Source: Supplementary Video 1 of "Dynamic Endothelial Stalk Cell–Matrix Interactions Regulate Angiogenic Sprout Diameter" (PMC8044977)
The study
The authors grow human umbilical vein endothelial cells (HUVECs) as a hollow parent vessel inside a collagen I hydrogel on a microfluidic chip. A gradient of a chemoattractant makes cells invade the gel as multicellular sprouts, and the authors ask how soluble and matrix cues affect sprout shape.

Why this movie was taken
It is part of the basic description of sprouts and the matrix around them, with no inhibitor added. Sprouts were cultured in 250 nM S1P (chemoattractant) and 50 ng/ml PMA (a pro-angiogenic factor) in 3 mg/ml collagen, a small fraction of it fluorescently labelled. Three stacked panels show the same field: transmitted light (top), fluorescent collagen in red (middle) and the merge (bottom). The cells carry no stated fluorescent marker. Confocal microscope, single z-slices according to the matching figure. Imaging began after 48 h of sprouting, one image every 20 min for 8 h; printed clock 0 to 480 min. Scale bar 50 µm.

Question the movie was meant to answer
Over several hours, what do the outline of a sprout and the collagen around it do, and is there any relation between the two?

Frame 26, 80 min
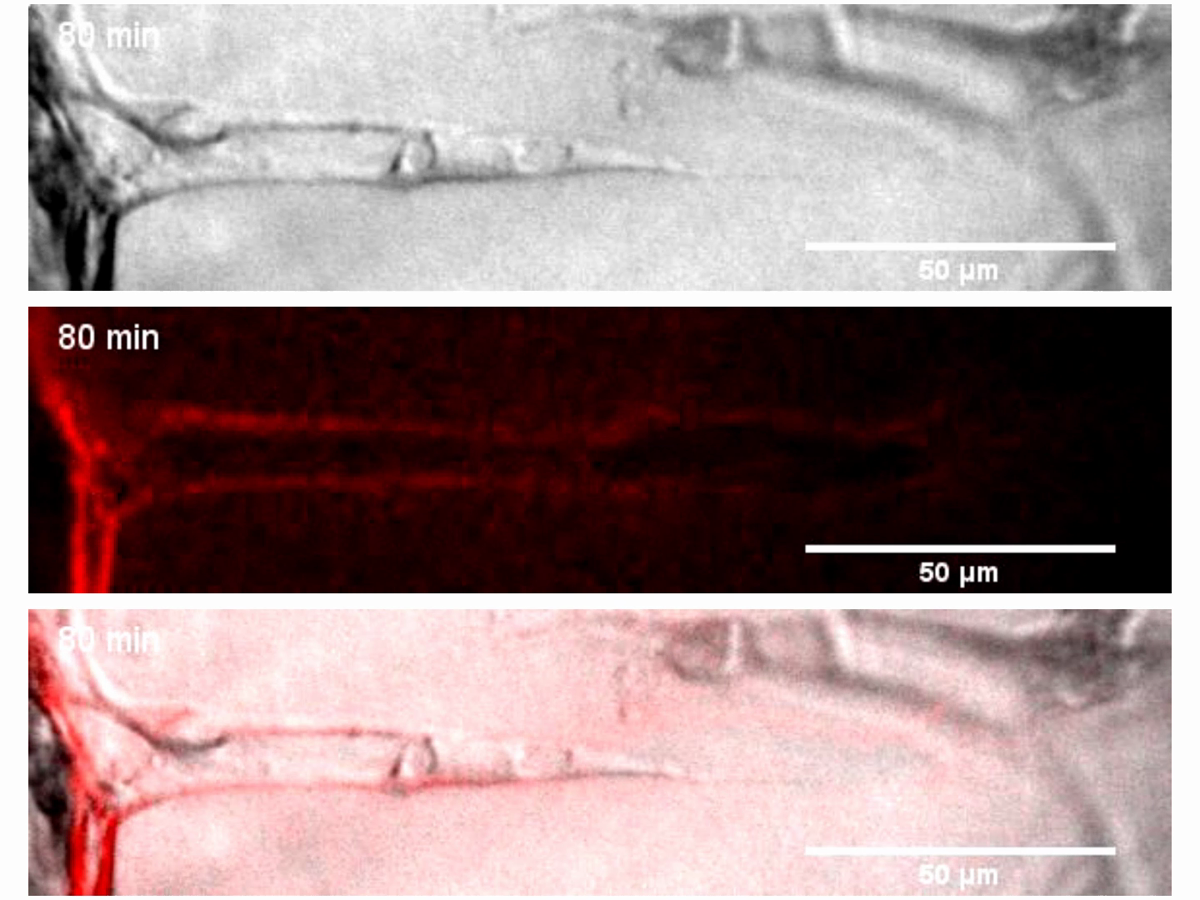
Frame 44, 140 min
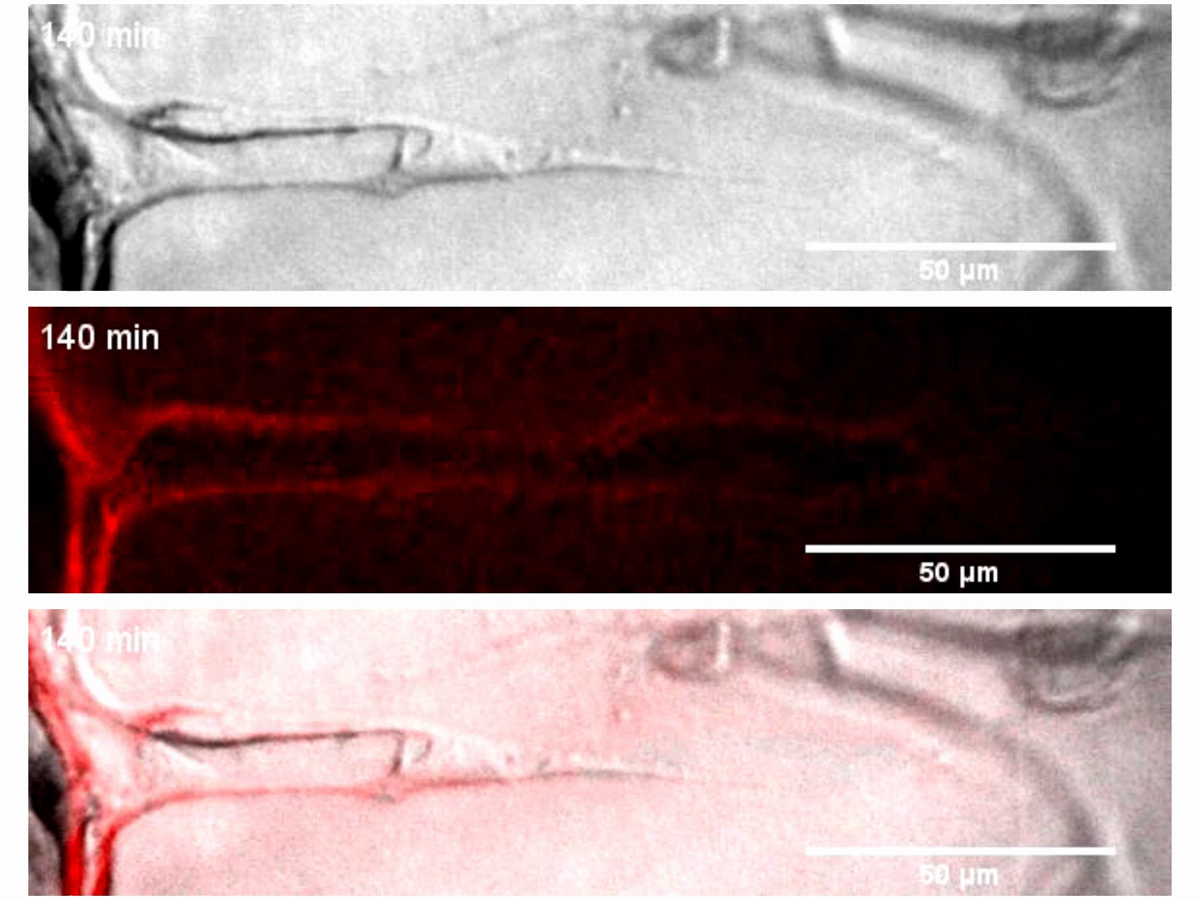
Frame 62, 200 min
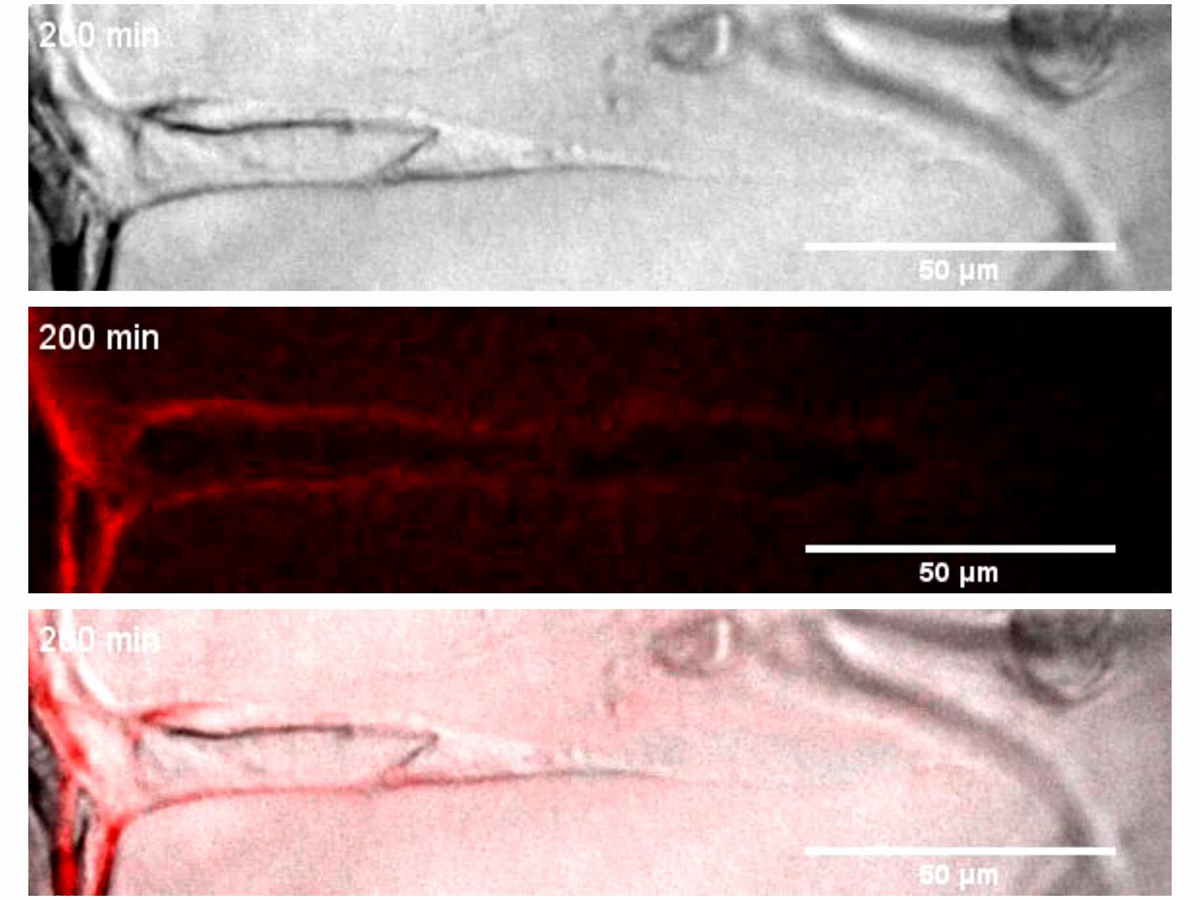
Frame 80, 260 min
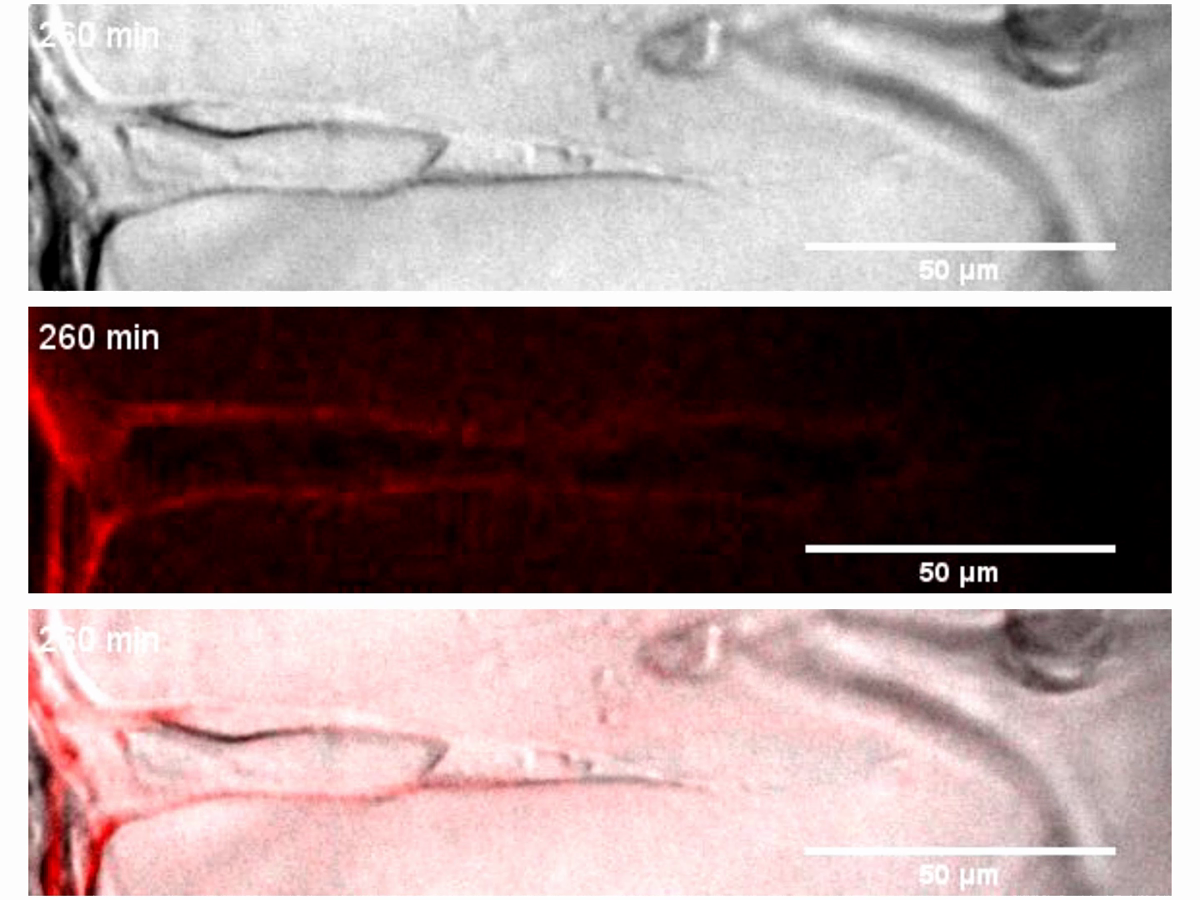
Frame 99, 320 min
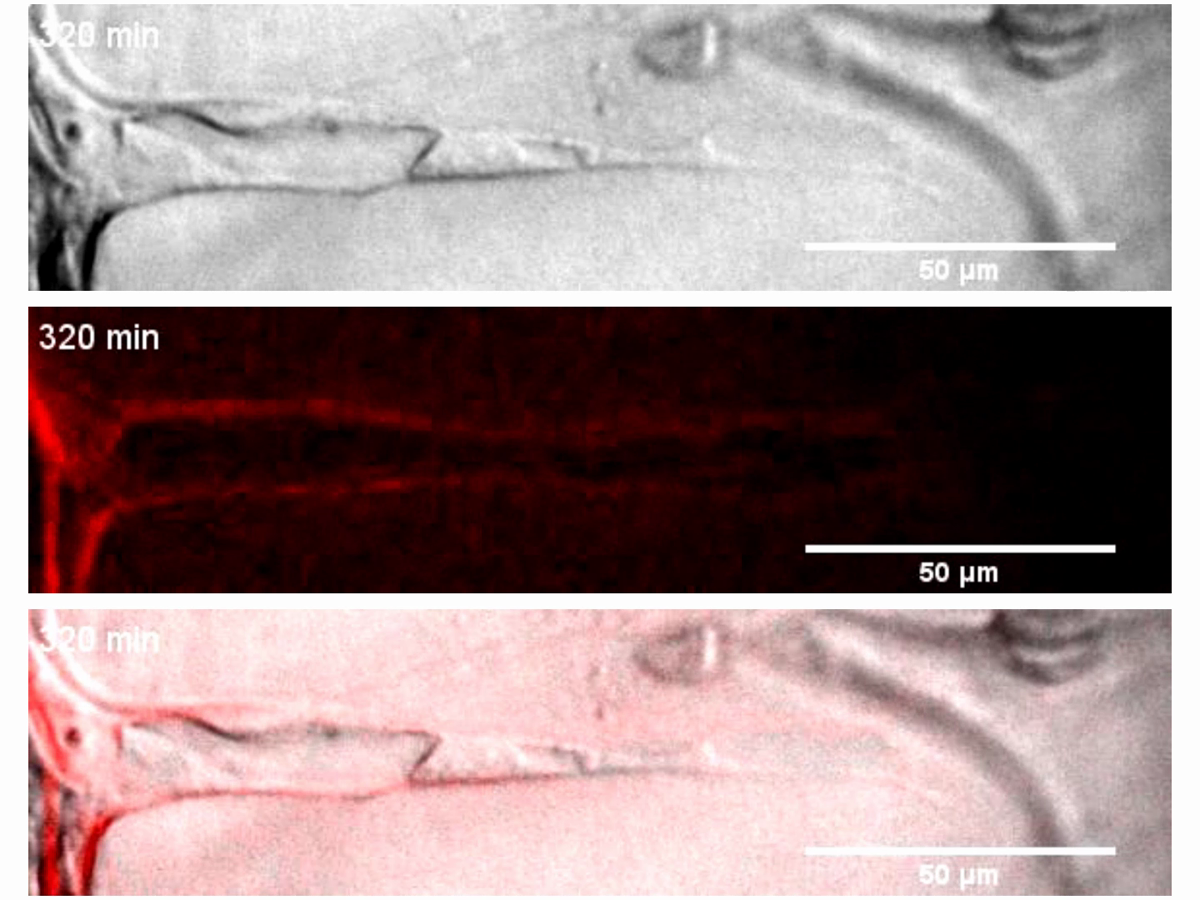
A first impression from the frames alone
The same spot on the lower edge deforms repeatedly, as if the matrix keeps an anchor or scar after the partition leaves. Seen: an outward bulge forms beneath the rounded body at about 80-160 min and flattens at 180-200 min. A corner appears at about 220-240 min, persists to 380 min, flattens near 420 min and is faintly visible again at 460-480 min. The corner does not travel with the partition: the two nearly coincide at 240 min and lie roughly 20 µm apart by the end. It moves vesselward, broadly with the gel and the knot on the opposite edge, though perhaps somewhat more than the gel. The collagen often bends at the same place. Inference: the bulge and the later corner may be one recurring site, such as a long-lived adhesion cluster, a locally softened or cut collagen patch, or a plastic imprint. The earlier reading was two separate reversible elastic matches. Recurrence at one material site would instead mean local matrix memory that biases later cell shape.

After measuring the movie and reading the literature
Sprout edge deforms twice at one collagen spot
In one new blood-vessel sprout filmed for eight hours, one spot on the side bulged, nearly flattened and then formed a corner; both deformations sat on the same small part of the surrounding collagen, at a dim point that was there when filming began.

This is one site in one sprout, and the tests that would show cause (adhesion label, z-stack, softness, cell removal) cannot be run on this movie. What can be run is the check the first reader proposed, a gel-registered kymograph, and it supports the observation.

A sprout stalk squeezes the collagen around it into a thin bright sleeve. I averaged the repeated frames into 25 time points and traced cell edge and collagen ridge separately. The edge is deformed at 8 of 8 time points from 20 to 160 min, shrinks to about 0.6 µm at 180-220 min, and is deformed again at 13 of 13 from 240 to 480 min. In the lab frame the site slides about 12 µm toward the vessel. With the collagen sleeve as ruler, site masked out, the early and late peaks lie at 400 and 397 px, with overlapping intervals. Other rulers are less kind: red gel below leaves 1.3 µm between them and transmitted-light gel roughly 2.4 µm. The partition moves the other way and ends about 20 µm off.

The two episodes differ. Early, the edge pushes out 1-2 µm while the collagen line stays straight (0 of 8 time points above 0.8 px). Late, edge and collagen step out together at 13 of 13. That argues against a scar stamped by the first bulge.

The sleeve at this point is dimmer than its surroundings at 24 of 25 time points, including time zero; over the whole movie only 0.6% of positions are as dim. Against a simple weak-spot account: the dip is about 20% deep, nearly tied with another position by a second measure, fades by the end while the corner remains, and only 1 of 7 dips carries a corner. I infer, at about even odds, a discontinuity that predates filming and lets the wall hinge. An anchored adhesion or a fold leaving the plane remains open.

The other movies cannot test this: both are drug-treated without labelled collagen, and steps in Video 2 did not follow the gel.

The paper reports that edge and collagen move together; Fig. 4B shows the corner at 52 h without comment, and its kymograph is taken elsewhere. Cells using pre-existing weak spots in collagen and collagen plasticity are known. Recurrence at one spot on an endothelial stalk was not found in eight searches. Next: z-stacks of paxillin and collagen in many sprouts, then cell removal.

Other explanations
1. Long-lived adhesion cluster or anchored cell rear (about 22%). For: co-movement with collagen; slightly more travel than some gel markers, as pulling would give; early bulge under the rounded body and junction base. Against: the corner stays when the partition base is 20 µm away. No adhesion label, so not excluded; may coexist with the break.
2. Optical (about 13%): a slice crossing a fold, branch or tilted surface. It could move with the gel and dim the ridge. For: single z-slice; double contours early. Against: edge and fluorescence bend together at 13 of 13 late time points and the dip outlasts the rounded body. Not excluded without a z-stack.
3. Plastic imprint stamped by the first bulge (about 8%). For: collagen keeps cell-made deformation. Against: collagen line unbent at 8 of 8 early time points; dip already present at 0 min.
4. Two unrelated elastic events at nearby places (about 7%). For: independent gel rulers leave 1.3-2.4 µm between them. Against: sleeve ruler gives 0.5 µm, and the partition is no longer there.
5. Drift, repeated frames or compression as the cause of co-motion: excluded, since gel above, gel below and partition move by different amounts or in opposite directions.

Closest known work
Nearest opened: PMC6581915 (passages): immune cells squeeze through pre-existing 1-4 µm weak spots in a collagen I layer in zebrafish, and some holes stay open. Same: a small persistent matrix gap used by cells. Differs: whole cells crossing, not the outline of an endothelial stalk.
PMC8044977 (source, passages): edge and compacted collagen move together. Differs: no material site, no recurrence.
PMC5635002 (passages): collagen gels irreversibly and history-dependently remodelled by traction. Differs: bundles between cancer cells.
PMC10721650 (passages): endothelial cells permanently rearrange plastic hydrogels. Differs: bulk plasticity.
PMC6946139 (passages): displacement imaging of HUVEC sprouts in collagen with S1P; no recurring site in the passages read.
PMC6175826, PMC9498339, PMC4763258: listing only, not opened.
Left as new: two shape episodes of one stalk edge, 4 h apart, on one material spot that is dim in the collagen sleeve; n = 1.

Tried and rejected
Lab-frame, upper-speck and partition registration did not align the two episodes. Direct red correlation hit its search limit, and even the wide search was ambiguous at 480 min (0.80 against 0.79), so chained tracking was used. Chained trackers differ: below the site, red -70 and transmitted light -60 px. Circularity of registering on the sleeve was reduced by masking ±25 px around the site. The plain claim that the edge flattens fully was rejected: 3.6-3.9 px remains. A plain scar left by the first bulge was rejected as the leading reading because collagen did not bend then. The outward collagen spur, excess 50-58 against 35-47 early, is no longer in excess at 360-480 min and is not relied on. Video 2 gave no gel-fixed corner.

